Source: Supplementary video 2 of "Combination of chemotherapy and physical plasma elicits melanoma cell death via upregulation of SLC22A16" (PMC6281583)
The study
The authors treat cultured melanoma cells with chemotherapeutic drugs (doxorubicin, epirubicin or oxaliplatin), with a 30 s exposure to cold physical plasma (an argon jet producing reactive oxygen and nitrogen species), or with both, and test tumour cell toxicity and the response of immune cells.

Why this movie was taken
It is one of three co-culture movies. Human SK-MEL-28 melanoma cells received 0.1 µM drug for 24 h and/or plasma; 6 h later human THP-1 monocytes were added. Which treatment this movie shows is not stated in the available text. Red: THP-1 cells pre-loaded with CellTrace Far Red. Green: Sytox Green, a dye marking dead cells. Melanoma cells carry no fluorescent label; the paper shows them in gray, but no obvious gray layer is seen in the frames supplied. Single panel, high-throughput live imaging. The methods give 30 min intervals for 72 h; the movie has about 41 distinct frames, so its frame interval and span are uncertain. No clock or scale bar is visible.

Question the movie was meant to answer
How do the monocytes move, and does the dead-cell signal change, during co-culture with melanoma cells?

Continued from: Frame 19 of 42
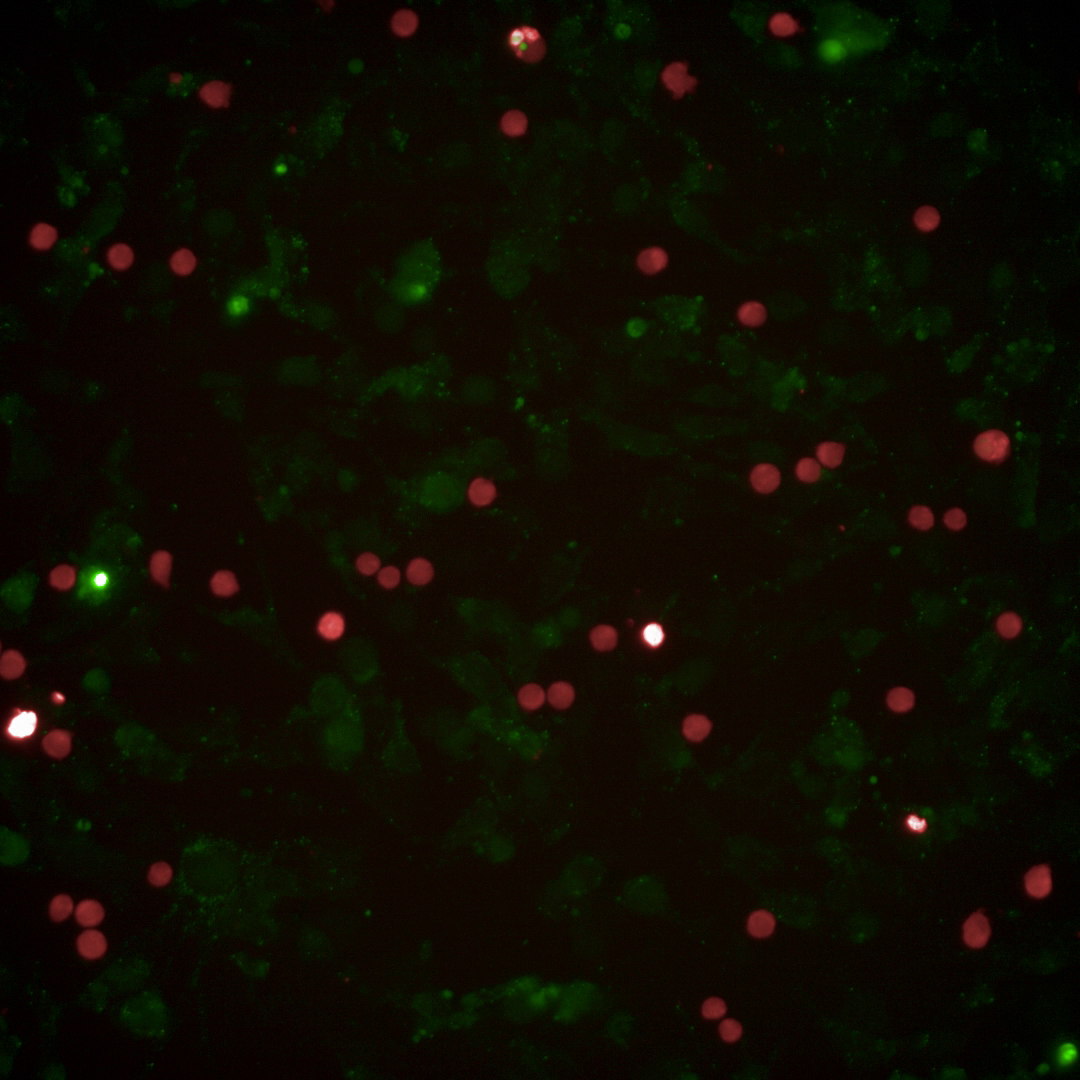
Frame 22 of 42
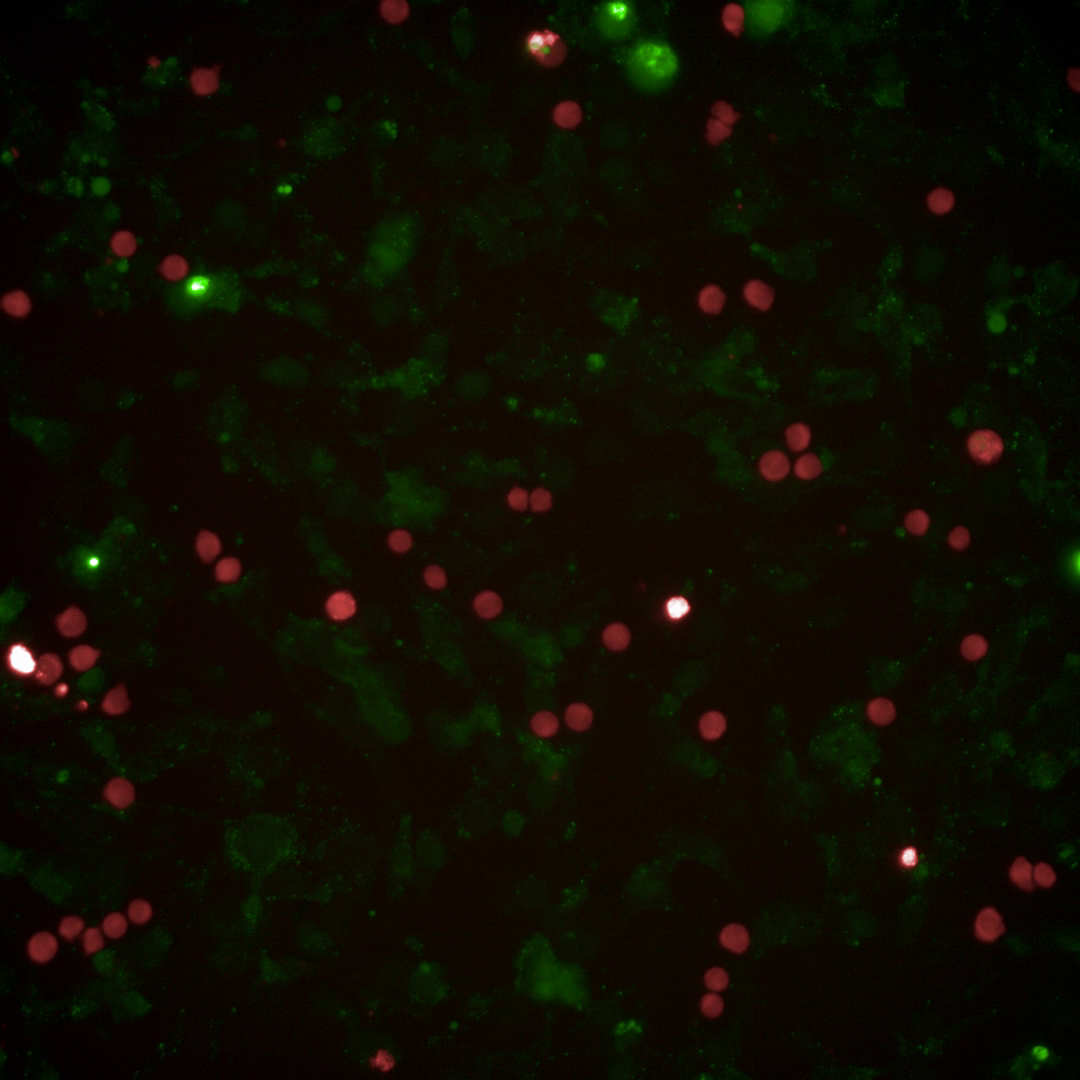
THP-1 monocytes are dividing in several places while melanoma death rises locally. Four large monocytes have each apparently given way to two smaller, touching cells, two of these pairs with uneven outlines that suggest recent cytokinesis. The bright sphere I expected to divide at frame 19 has not; that mitotic reading now looks doubtful, unless mitosis is delayed.

Near the speckled corpse, two rounded, Sytox-positive bodies have appeared, the upper one brightening first. Their granular glow and condensed spots fit melanoma cells that have rounded up and lost membrane integrity, although drifting remnants are possible. No intact-looking monocyte touches them. On the left, another melanoma remnant brightens before a monocyte reaches it, so that contact cannot have started the death.

Monocytes briefly crowd the notched corpse, then mostly separate. One still adjoining it shows a small bright speck, perhaps ingested or just overlying debris. A fragment that overlapped a monocyte now lies free, so uptake remains unproven.

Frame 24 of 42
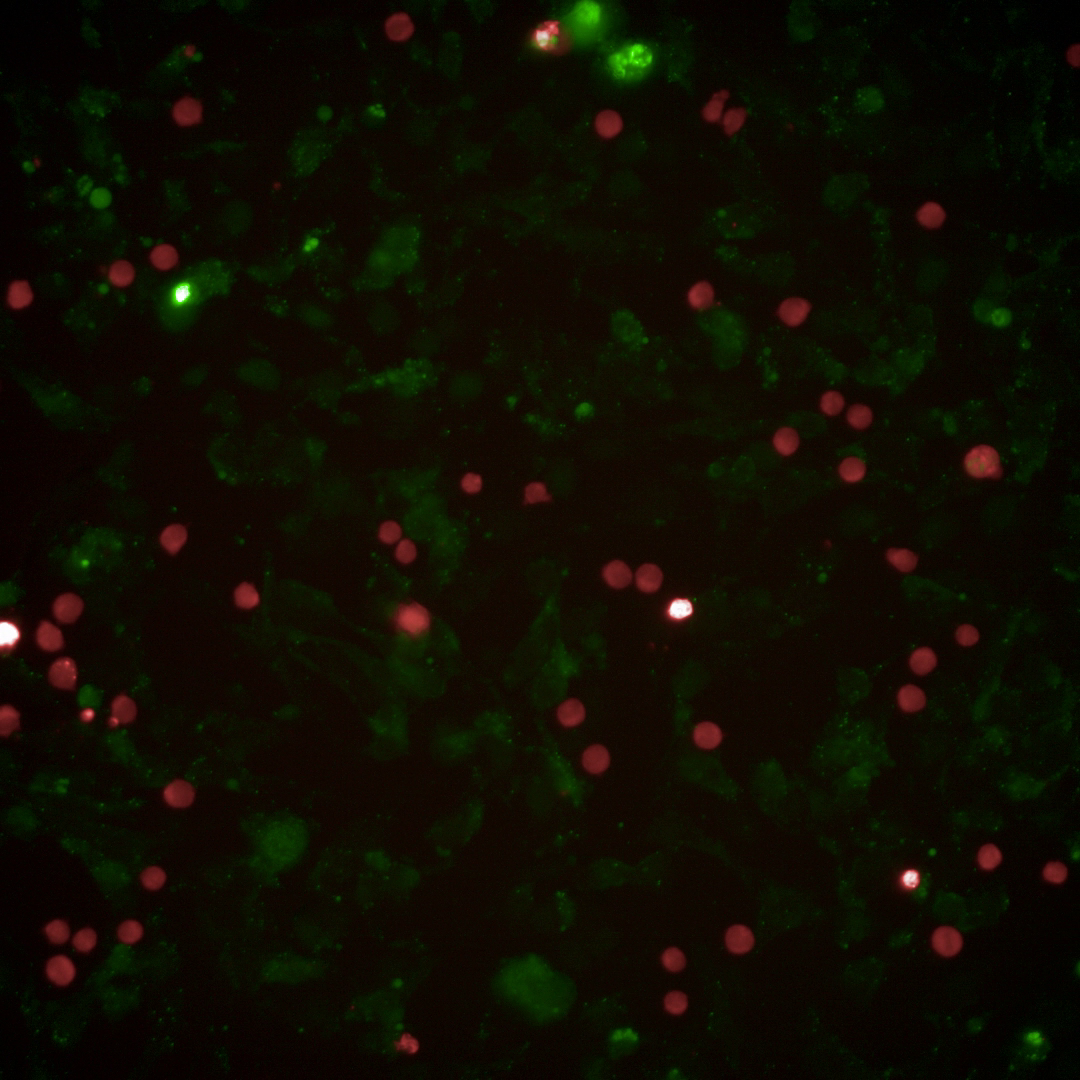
THP-1 monocytes keep cycling and crawling while existing melanoma damage matures. The right-hand trio becomes four as its large member is apparently replaced by two small cells, consistent with division. An uneven pair near the lower right edge has rounded and separated like daughters. The upper pair, however, remains lobed, so blebbing or stalled separation now competes with my recent-cytokinesis reading. The undivided bright sphere shifts and blurs, probably lifting from the focal plane because it is loosely attached. Near the central corpse, which barely moves, one monocyte advances several diameters in a steady direction, favouring crawling over drift.

The specked monocyte has left the notched corpse with its specks. They are therefore probably carried debris, ingested or surface-bound, rather than chance overlap.

Of the two rounded Sytox-positive bodies, the lower now holds several bright clumps, fitting nuclear fragmentation, while the upper becomes more diffuse. On the left, one remnant intensifies as its monocyte withdraws, and another fades. Death still does not spread.

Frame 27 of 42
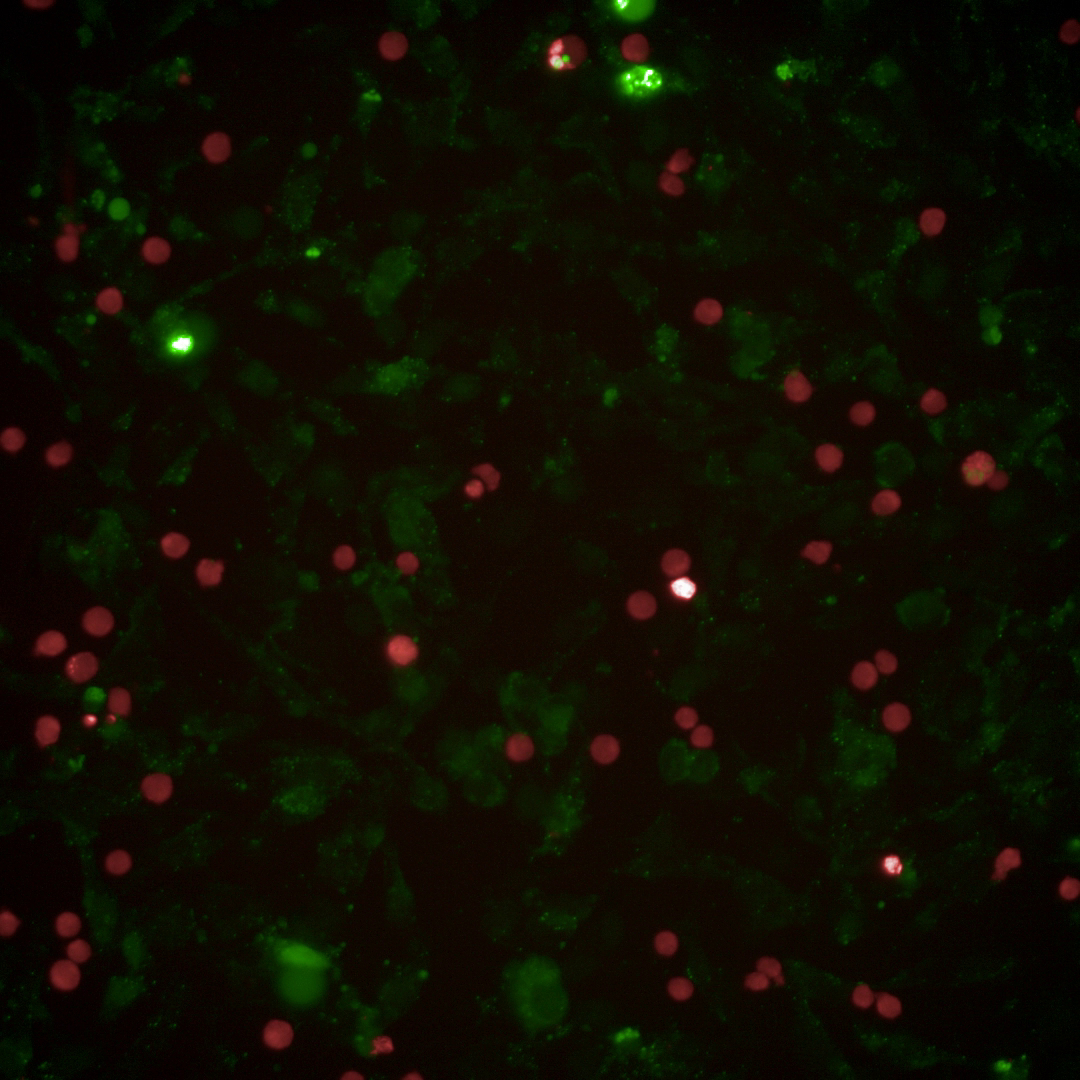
THP-1 monocytes keep dividing: in the lower right, three large round cells give way in turn to two smaller bodies each. The newest pair still has uneven outlines, while the earliest has travelled away together. The bright sphere that blurred is sharp again, supporting temporary lifting out of focus. It remains undivided, so I withdraw my frame 19 prediction of imminent mitosis.

A large monocyte near the right edge, almost stationary and undivided, gains several Sytox-positive granules while keeping its CellTrace. Uptake of dead-cell debris would do this with an intact membrane; early membrane failure or debris lying against it is also possible.

Another melanoma cell is probably dying in the lower left, where a diffuse Sytox-bright body appears and then intensifies. A monocyte nears only afterward and makes no visible contact, again favouring earlier treatment injury, although a floating remnant may have drifted in.

One monocyte moves between the speckled corpse and the two older Sytox-bright bodies and stays there as the upper body slides partly beyond the field edge. This could be local attraction to dying cells, but one arrival cannot exclude chance. The specked monocyte still carries its debris, strengthening attachment or ingestion. On the left, the remnant's intense spot has shifted and become two-lobed, fitting a detached, fragmenting nucleus.

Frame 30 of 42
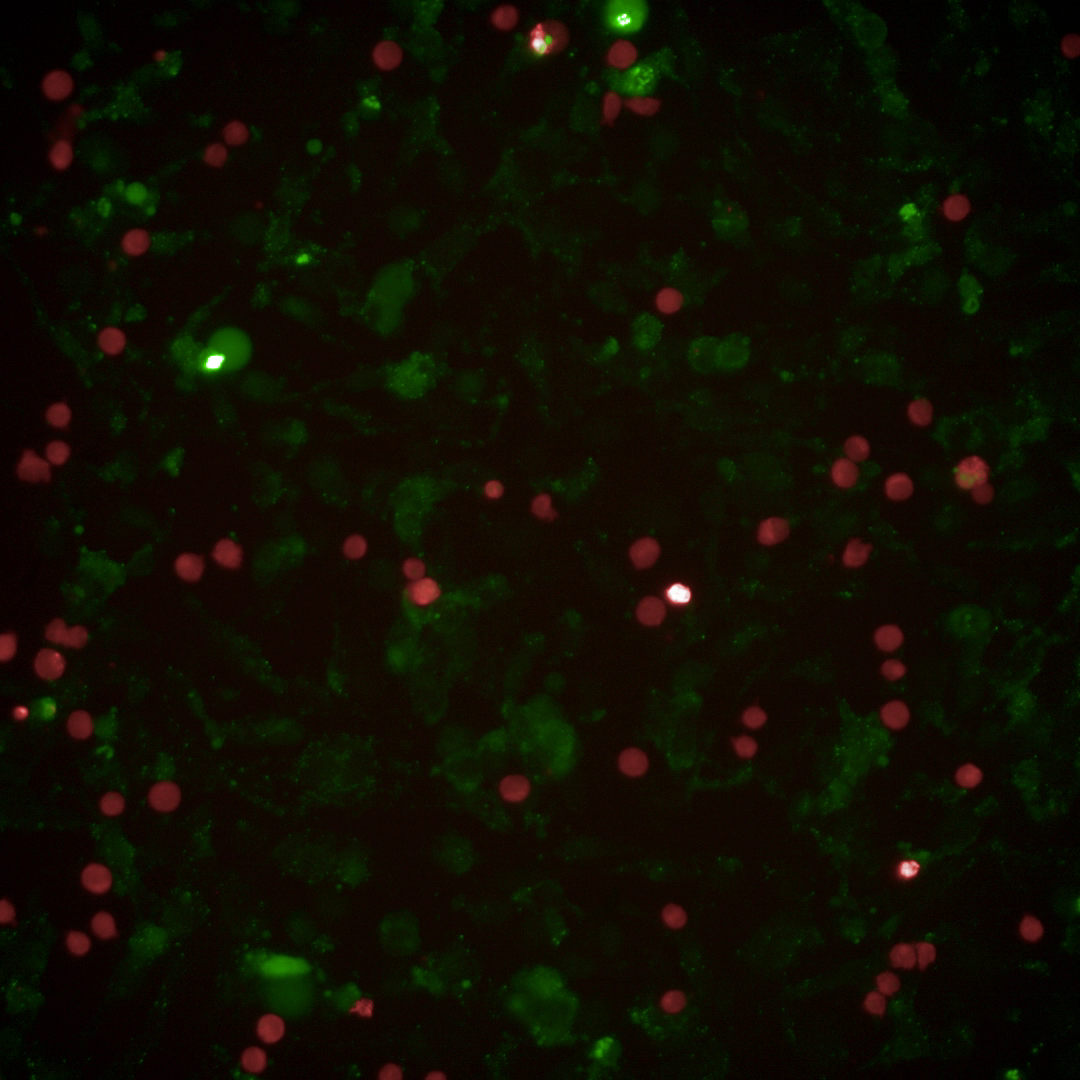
THP-1 monocytes may be gathering at a dying melanoma cell. The monocyte between the two Sytox-bright bodies near the speckled corpse stays, while a pair from below advances steadily, elongates and settles against the lower body. This strengthens local attraction, though three cells at one site could still be chance. The lower body's bright clumps dim as they approach, but it had failed long before, so they are not its killers; DNA degradation or focus loss could explain the dimming, and no uptake is visible. The upper body has come further into the field again and shows condensed spots.

On the left, a smooth, rounded Sytox-positive body becomes progressively sharper beside the melanoma remnant's intense spot, probably a ballooning membrane during secondary necrosis, or a swollen part coming into focus. No monocyte touches it. The granules in the large monocyte near the right edge brighten further in the Sytox channel while its CellTrace stays.

Division continues: in the upper left, a round monocyte becomes two-lobed, then two separate cells. Near the specked monocyte, another large sphere has just become two-lobed.

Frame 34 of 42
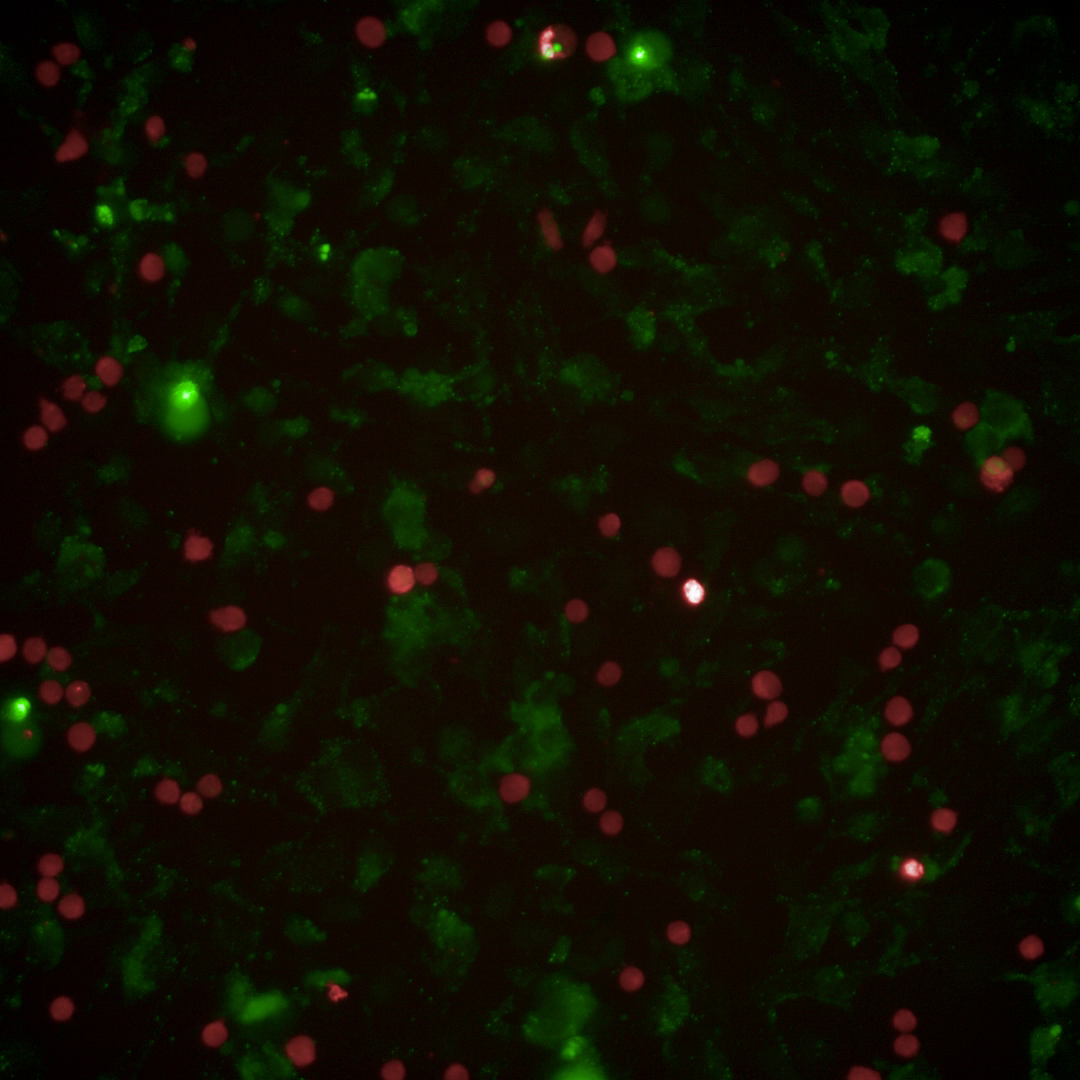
THP-1 monocytes are dividing vigorously even as more melanoma damage appears. Beside the central corpse, a large monocyte gives way to two small cells that then travel apart; two other isolated spheres also become pairs, one only after a delay. The specked monocyte also seems to divide, its speck staying with one apparent daughter, which fits carried debris.

The apparent gathering at the dying melanoma cell near the speckled corpse has dissolved. The pair that settled there leaves, partly elongated, and meets a third monocyte several diameters away, so I overread local attraction at frame 30; one monocyte still lies between the corpse and the Sytox-bright bodies.

On the left, the melanoma remnant's intense spot softens while its rounded body persists, consistent with DNA dispersing during secondary necrosis, or with focus loss. At the left edge, a Sytox-positive body intensifies and acquires a similar diffuse swelling. Monocytes were already nearby but show no clear contact or engulfment; a labelled fragment overlying it does not establish killing. Another bright body appears at the lower edge without monocyte contact.

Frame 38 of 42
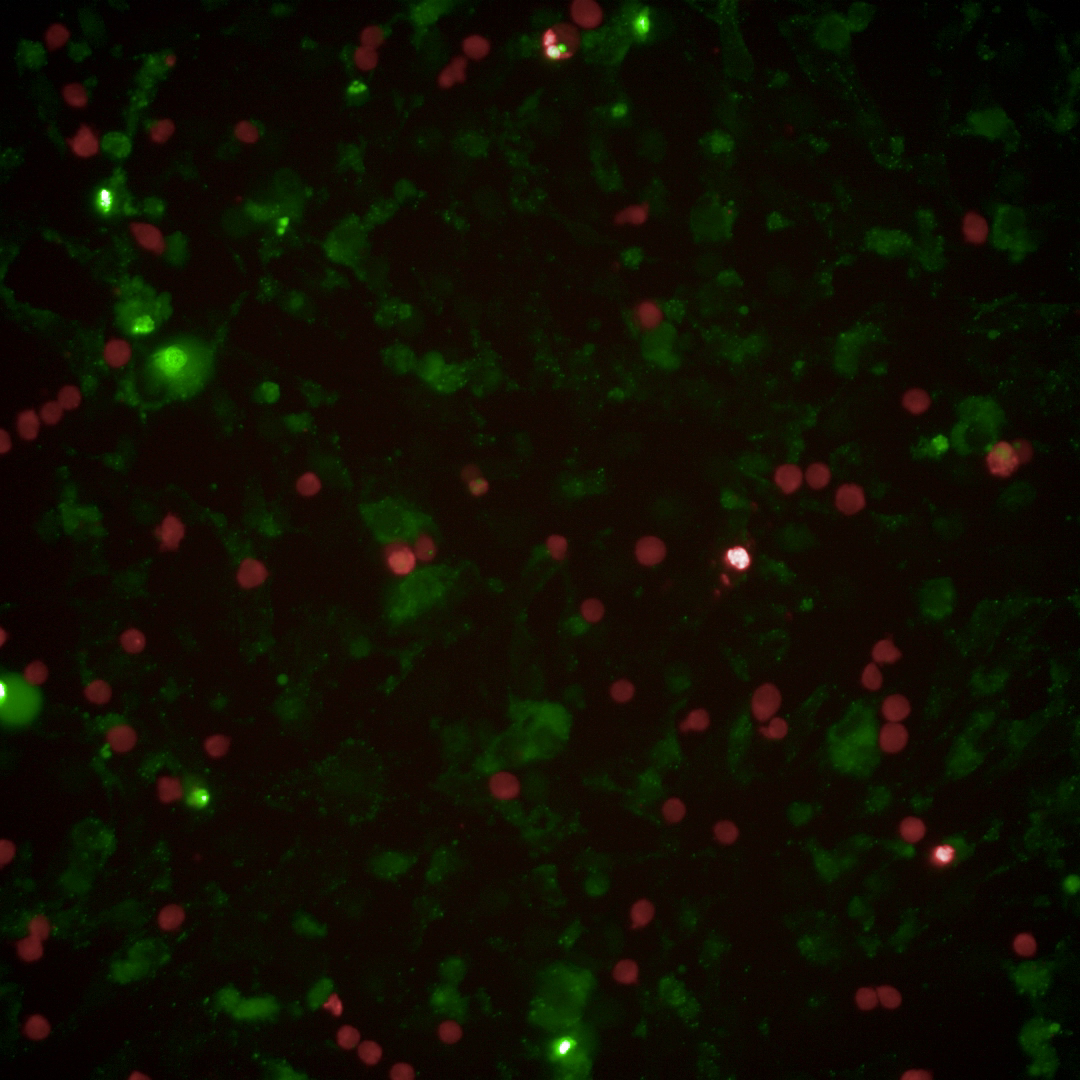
A THP-1 monocyte has probably died during the co-culture. In a trio at lower left, all three cells are fully CellTrace-labelled until the middle one abruptly becomes Sytox-positive and lobed, with only a remnant of CellTrace beside it, then shows one intense spot. This fits membrane failure with leakage of labelled proteins, although melanoma debris replacing a departing monocyte is possible. Its two neighbours remain intact, and a large sphere near the lower edge still gives way to two small cells, so toxicity is not general.

Melanoma remnants advance to later breakdown. On the left, the spot first sharpens again, so focus explains at least part of the softening I read as DNA dispersal at frame 34. The smooth ballooned body then drops from view, leaving a broader, granular spot in a diffuse halo; it may have ruptured, but swinging over or under the nucleus, out of focus, would look the same. A small adjacent body suddenly brightens and looks lobed; a monocyte was already nearby, without clear engulfment. The lower-edge body intensifies without monocyte contact. The central monocyte corpse sheds labelled fragments, still without detectable Sytox.

